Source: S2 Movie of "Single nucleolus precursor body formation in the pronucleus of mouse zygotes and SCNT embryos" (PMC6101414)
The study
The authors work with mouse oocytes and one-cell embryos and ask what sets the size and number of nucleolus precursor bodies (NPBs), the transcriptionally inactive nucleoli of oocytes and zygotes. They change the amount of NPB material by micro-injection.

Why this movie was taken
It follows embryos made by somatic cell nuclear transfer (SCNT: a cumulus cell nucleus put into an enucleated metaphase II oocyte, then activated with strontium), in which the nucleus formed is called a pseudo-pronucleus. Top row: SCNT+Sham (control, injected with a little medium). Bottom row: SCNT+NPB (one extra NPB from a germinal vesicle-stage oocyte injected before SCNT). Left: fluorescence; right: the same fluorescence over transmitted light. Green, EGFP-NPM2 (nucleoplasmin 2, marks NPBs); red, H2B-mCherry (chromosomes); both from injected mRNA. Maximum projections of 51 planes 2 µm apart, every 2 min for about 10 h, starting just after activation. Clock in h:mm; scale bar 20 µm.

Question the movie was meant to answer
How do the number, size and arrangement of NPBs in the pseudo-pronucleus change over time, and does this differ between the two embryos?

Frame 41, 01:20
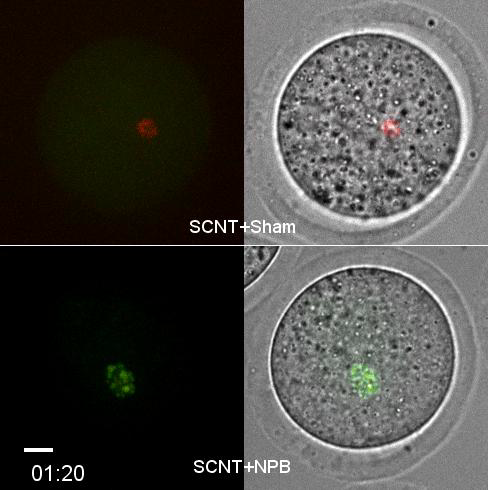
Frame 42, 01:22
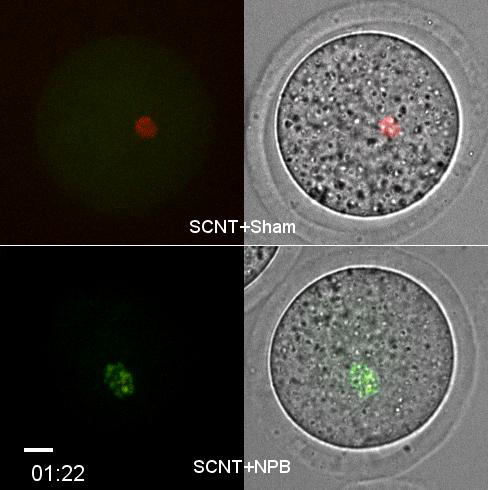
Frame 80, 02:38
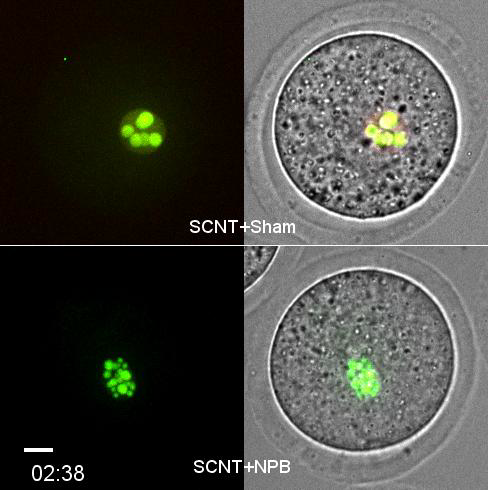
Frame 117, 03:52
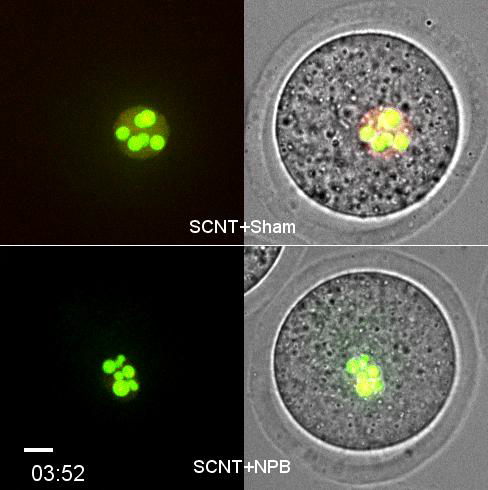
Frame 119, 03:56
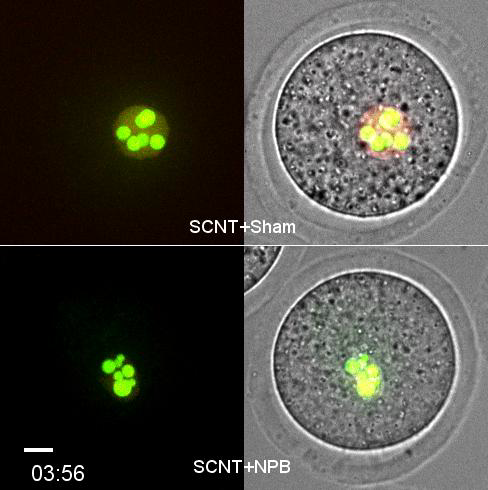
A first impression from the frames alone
Opposite routes: many sites collapsing to one body, versus about six sites that never merge. Frames show the extra-NPB embryo starting with many small NPM2 foci at once (00:50-01:20), then about fifteen bodies, and ending with one. The sham nucleus shows only a few large bodies from their first appearance and keeps about six. Early number therefore does not predict final number. Inference: more NPB material or a smaller nucleus may raise supersaturation, giving many nucleation sites, and also raise crowding, which later drives coalescence. The many foci could instead be young NPBs in several small nuclear lobes or karyomeres that join later. One embryo of each type cannot separate dose from nuclear size or embryo variation.

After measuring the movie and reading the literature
Many nucleoli fuse to one; six persist
In one cloned mouse embryo given extra nucleolar material, about fourteen small nucleolar bodies appeared and fused into one within five and a half hours, whereas in one control embryo about six bodies stayed separate to the end of the ten-hour movie.

One limit comes first: there is one extra-NPB embryo and one control, no dose series, no envelope marker and no depth data. What is seen below is firm; why it happens is not tested here.

When a transplanted somatic nucleus re-forms in an egg, it builds nucleolus precursor bodies (NPBs). The first reader saw opposite routes in two embryos, and the pixels agree. The extra-NPB nucleus (1 of 1) shows roughly 12-15 faint foci by 00:50-01:58 at sensitive thresholds (5-9 at the strictest), sharpening to 14-16 bodies by about 02:30-02:50. They fuse stepwise to about eight, four, three, two and one, the last pair between 05:30 and 05:32. The control nucleus (1 of 1) shows 4-7 bodies from its first countable frames, six resolved ones later, and no fusion seen to 09:58.

Uneven visibility is an unlikely main cause. The extra-NPB pattern reduced to the control's size, contrast and noise still gave 7-15 foci where the control gave 4-6, although blur plus a strict threshold narrows this to about five against three. Before about 01:26 the control is a compact clump and a hidden many-foci phase cannot be excluded.

Early number does not order final number across the four nuclei available. In the fertilized control movie, 2 of 2 pronuclei begin with a few bodies and end with one, so starting with few does not prevent fusion.

For the final number, material per nucleus is the best explanation. The extra-NPB nucleus ended with roughly 1.7-2.0 times the NPB volume in a smaller nucleus, and the paper's many-embryo data support dose. It is not an all-or-none rule: about 42% of extra-NPB pseudo-pronuclei still lacked a single NPB and about 19% of controls had one.

Two of my first readings failed on recheck. Crowding was not equal: in the unsaturated red channel NPBs filled 37-42% of the extra-NPB nuclear area against 31-32% in the control, so crowding stays possible. And the control's bodies did not merely scale with the nucleus; they moved outward faster than it grew until about 05:40, then kept pace.

The higher early number is unexplained. That nucleus was also elongated, imported NPM2 about an hour earlier and showed little histone label. Supersaturation, lobes or karyomeres, and embryo variation remain open.

The source paper states the fused-versus-maintained contrast, and Fig 3B shows these very embryos; Fig 4 has no NPB counts. It does not count early bodies. A simulation of human nucleoli gives the nearest outside parallel. The finding is real but mostly the authors' own.

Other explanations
The likelihoods below are for the early-number difference; the causes can overlap.
1) Embryo or nuclear variation unrelated to dose, 0.4. For: n = 1 each; the extra-NPB nucleus is elongated (eccentricity 0.56-0.70 against 0.2-0.5), imports NPM2 earlier (by frames 15-20 against about 48-52) and has very weak H2B. Against: nothing in the movies; the population data bear only on final number.
2) Young NPBs in several lobes or karyomeres that join later, 0.25. For: scalloped cluster with no visible nucleoplasm until about frame 112-120. Against: one connected region from frame 26, solidity 0.93-0.96 against 0.955-0.98 in the sham, one smooth outline later. Unresolved without an envelope marker.
3) Higher supersaturation, more sites, 0.3. For: direction fits added material. Against: early nuclear areas are alike (679-747 px sham, 810-835 px extra-NPB), so a smaller early nucleus is not the reason; early concentration not measurable.
4) Detection difference, 0.1-0.15. Different channels and brightness; the rescaling control argues against it but weakens with blur and a strict threshold.
5) Sham passed through many foci before frame 44: 0.15, not excluded.

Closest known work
Nearest: PMC6101414 (source, opened): same embryos, same fused and maintained outcomes; left over is only the early count (about 12-16 against 4-7) in one pair of embryos. PMC8613291 (opened, passages): simulated human nucleoli; nine clusters nucleate almost at once, then merge or evaporate to two; chromatin contacts promote nucleation and hinder coarsening. Same: early many, later few, separate control of nucleation and fusion. Differs: in silico, somatic nucleoli, no NPB dose. PMC11065130 (opened, passages): review repeating the source result on insufficient volume; no early counts in the passages read. PMC6879204 (search result only): live human nucleolar coalescence. PMC9853468 (search result only): NPB migration speed in human zygotes. Earlier papers on multiple NPBs in cloned embryos are cited by the source and were not opened.

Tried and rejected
Green counts in the sham before frame 64 (up to 45-79; up to 24) are compression noise, and automatic counts in both nuclei after about frame 94 (up to 19 when four bodies are visible) are texture on saturated discs; red and eye counts were used instead. The disc fit misses overlapping bodies (sham 4 at frames 86-103). S1 automatic counts after fusion are wrong for the same reason, so outcomes were read from images. My first claims that crowding was equal in the two nuclei and that sham spacing simply scaled with the nucleus were tested again and withdrawn. Absolute um^3 were not given: the bar is 29 px, which would make the oocyte implausibly large. A search on supersaturation and droplet number returned mostly cloud physics.

